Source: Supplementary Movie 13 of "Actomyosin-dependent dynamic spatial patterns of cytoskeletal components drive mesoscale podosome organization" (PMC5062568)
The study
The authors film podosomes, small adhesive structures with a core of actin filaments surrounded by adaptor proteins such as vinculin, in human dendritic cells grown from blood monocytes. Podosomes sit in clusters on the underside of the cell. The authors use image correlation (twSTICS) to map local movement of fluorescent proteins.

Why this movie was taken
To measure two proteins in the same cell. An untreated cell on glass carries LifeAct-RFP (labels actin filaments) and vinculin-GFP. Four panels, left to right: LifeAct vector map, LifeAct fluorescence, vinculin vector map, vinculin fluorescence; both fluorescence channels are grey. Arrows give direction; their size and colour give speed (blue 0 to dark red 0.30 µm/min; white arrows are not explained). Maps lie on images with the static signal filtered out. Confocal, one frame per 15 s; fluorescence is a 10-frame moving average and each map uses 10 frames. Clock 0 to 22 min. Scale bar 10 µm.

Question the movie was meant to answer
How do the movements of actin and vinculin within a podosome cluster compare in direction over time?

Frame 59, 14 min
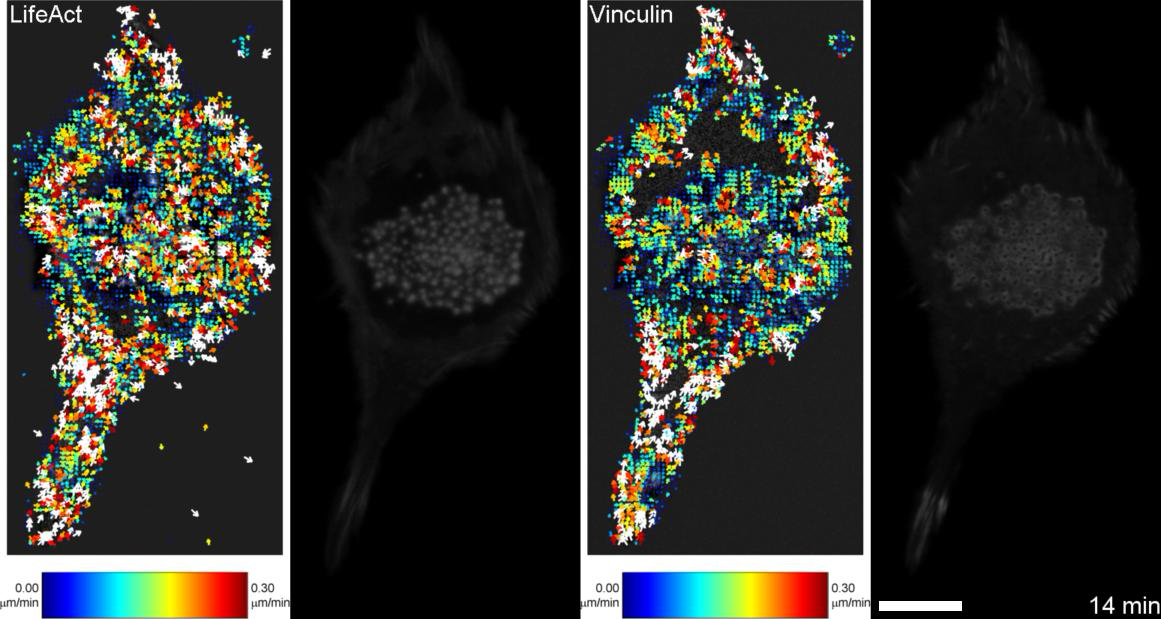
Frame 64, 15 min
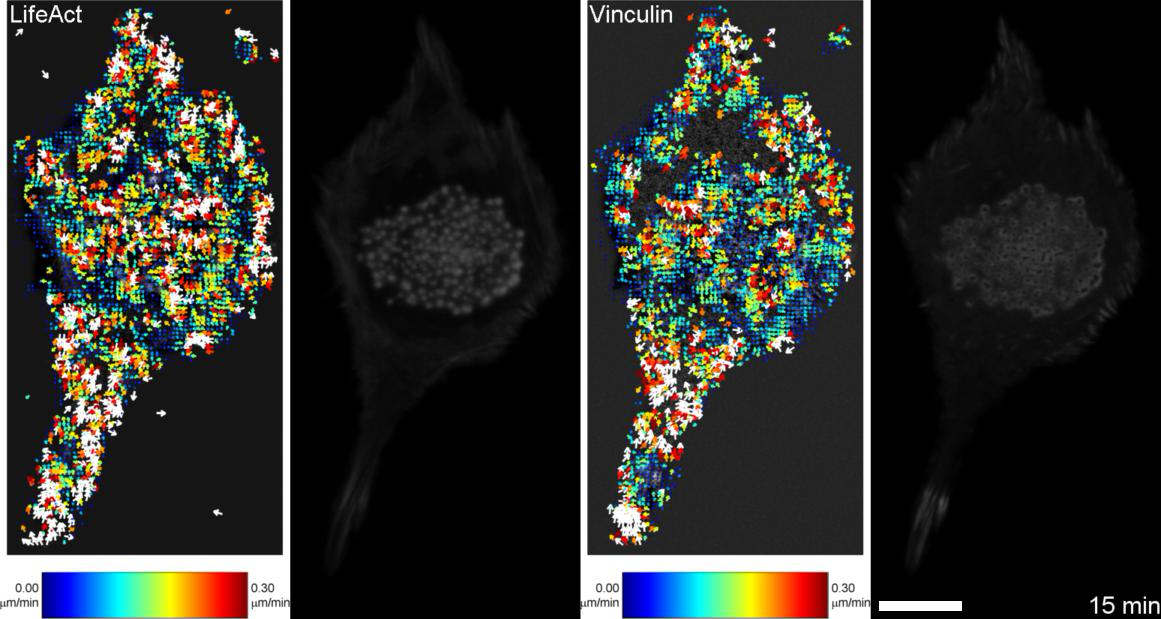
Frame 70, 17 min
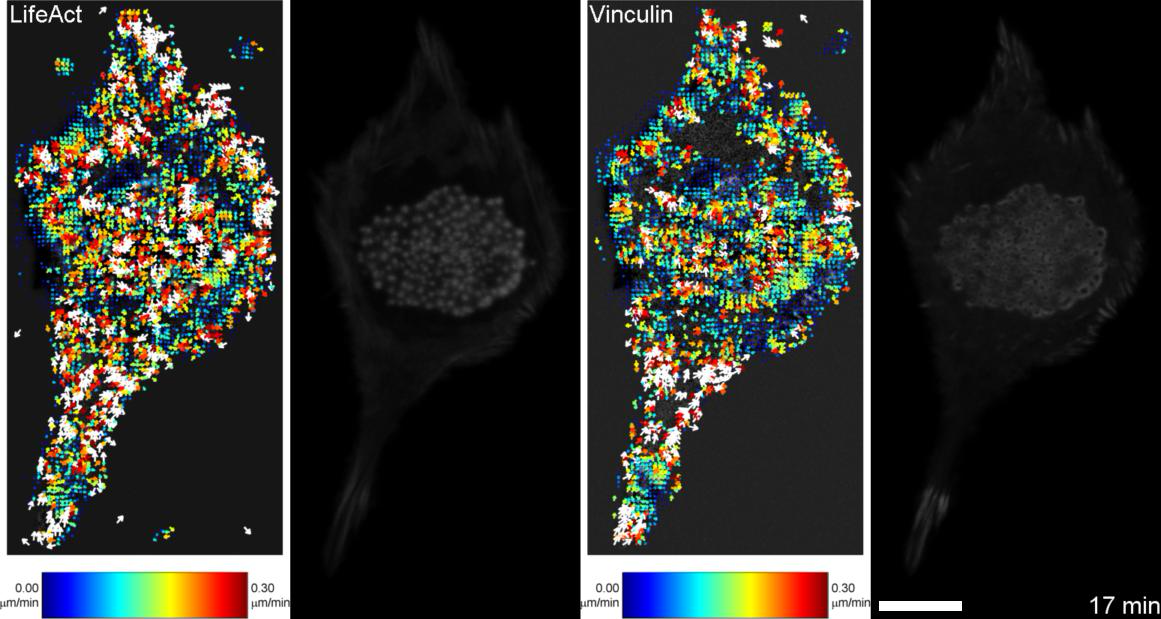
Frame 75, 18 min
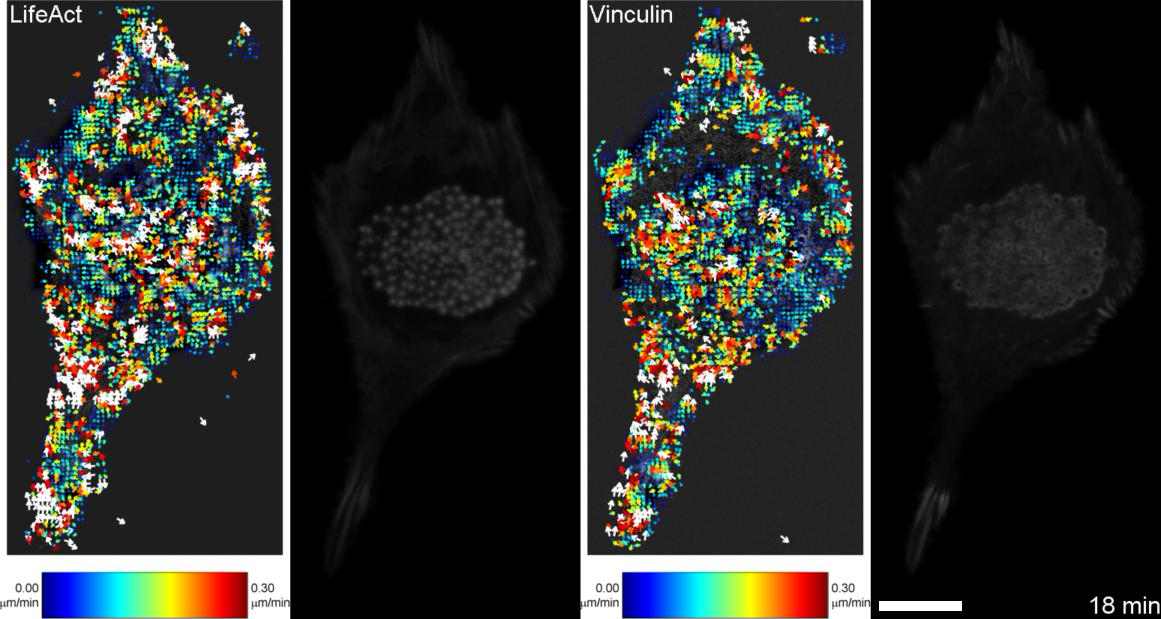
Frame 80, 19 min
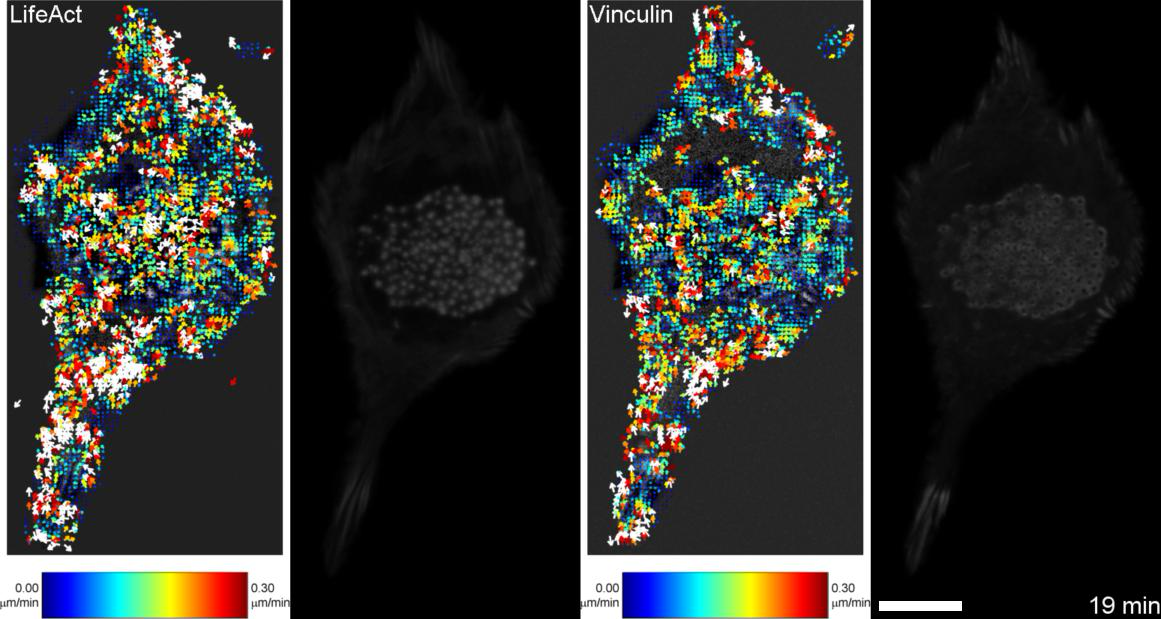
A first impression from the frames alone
A group of podosomes dims and refills together while the rim around it stays bright. In the frames, LifeAct in this patch falls by about 40% and vinculin by about a quarter, with the minimum near 16-17 min. Both recover by about 18-19 min, while rim cores hold or brighten. In-phase actin and vinculin oscillation within podosomes is known (PMC10202956). What stands out is the supra-podosome size of the dip and its sharp boundary at the rim, which suggests coupling among neighbours. Bright rim and dim interior could also mean load or actin supply passing between groups (inference).

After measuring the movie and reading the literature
Neighbouring podosomes dim and recover together
In one cell, a patch of five or six neighbouring podosomes about 3.6 µm across lost half its actin label and a third of its vinculin for about three minutes and then regained both, which fits the podosome waves already described in these cells; the brightening of the cluster rim beside it was not a general feature.

Two tests could not be run: no membrane marker was imaged, so local lift of the cell is not excluded, and there is no usable myosin test, because the blebbistatin cluster is sparse and changing and still gave 14 dips. A third came out against the finding as written: the bright rim is not general.

The dip itself is real, one event in one cell. Between about frames 59 and 79, five or six podosomes just inside the lower right edge fade and come back. Mean LifeAct falls 49% and vinculin 30%, both lowest near frame 68 and recovered by frame 79. The proteins are in phase to about one frame, within the limit of a 10-frame average. Drift, saturation and a whole-cell change are excluded. LifeAct falls more than vinculin, and patch vinculin stays above the lamella, which argues against lift. Shuffling core traces among positions never gave a dip as large in 40 trials, although single points were as deep.

Similar dips spanning at least three podosomes occur 10 times in Movie 3, one with 15 podosomes, and once in Movie 15. They are absent from the Movie 20 control (0 of 15, mostly single podosomes fading) and from Movie 4 at the same threshold. So the behaviour repeats in 2 of 4 other movies and is strongest in one cell.

The size, about 10 µm², and the 3 min at half depth fit the waves of about 3 µm and 5 min in PMC10202956. The source paper already reports correlated neighbours, wave-like kymographs and matching actin and vinculin directions, and its closing scheme draws this. It does not plot both intensities in one region, though a referee asked. That same-region record is all that is left as new.

Shared timing among these neighbours is shown; coupling as its cause is inferred. Average core-to-core correlation is weak, about 0.1 at 1-2 µm for LifeAct. Passage of material or load to the rim is untested. The chosen rim gained 79% of the LifeAct the patch lost, but it was chosen after the fact. Outside the event rim and patch are not significantly antiphase, and only 2 of 10 comparable dips had a rim more than 10% brighter. The sharp boundary is therefore best read as a trough that happened to lie beside a peak. The kymograph suggests inward travel, but trough times do not advance steadily. I rate it a clear example of known behaviour.

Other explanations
As main cause: (1) local membrane lift or focus change, about 10%. For: both channels fall together. Against: LifeAct falls more than vinculin, patch vinculin stays above nearby lamella (28.8 against about 20.5), adjacent rim brightens and lamella is steady. Not excluded: the decisive test, a membrane or volume marker, was not imaged. (2) Coincidence of independent podosomes, about 5%. Against: 0 of 40 permutations as large. For: average neighbour correlation is weak and cores in the patch dip unequally. (3) Other, including transfer of actin or load from patch to rim as the driver, about 5%. For: LifeAct gain in the chosen rim area is 79% of the patch loss, vinculin 63%. Against: areas chosen after seeing the event; patch-rim correlation outside frames 56-78 is -0.31, inside the circular-shift null (2.5% bound -0.39); bright rim in only 2 of 10 multi-core dips; no clear outward stream in the vector map by eye. (4) Display or bleaching artefact, under 1%: no saturation or splice, change local and reversible. Not exclusive with a wave: some cores may dissolve and be replaced rather than merely shrink (6 to 2 to 5 detected cores); smoothing prevents a decision.

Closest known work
PMC10202956 (opened) is nearest: random waves in dendritic-cell podosome clusters, regions about 3 µm lasting about 5 min, core and ring synchronised. Same: scale, duration, synchrony. Left as new: only a same-cell, same-region record of core actin and ring vinculin dropping and refilling across several podosomes, one event. PMC5062568 (source, opened): neighbour correlation and travelling actin and vinculin waves; this event not described. Proag 2015 ACS Nano (not opened; known through citations in the two papers): first-neighbour synchrony in macrophages. PMC6858452 (abstract opening only): myosin-crosslinked interpodosomal filaments.

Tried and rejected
General rim-interior antiphase: -0.58 for LifeAct over the whole movie but -0.31 without the event, within the null; bright rim in 2 of 10 multi-core dips. Clean inward travel: suggested by the kymograph, not by trough times. Movie 20 control as a repeat: rejected after counting cores, 0 of 15. Blebbistatin as an off-switch: 14 detections against 15 in the control panel, and more per area, in a sparse, changing cluster; neither supports nor tests myosin dependence. Movie 15 talin: whole-cluster dip of 130 µm², possibly focus, not used. Outward stream in vector maps: not evident by eye.

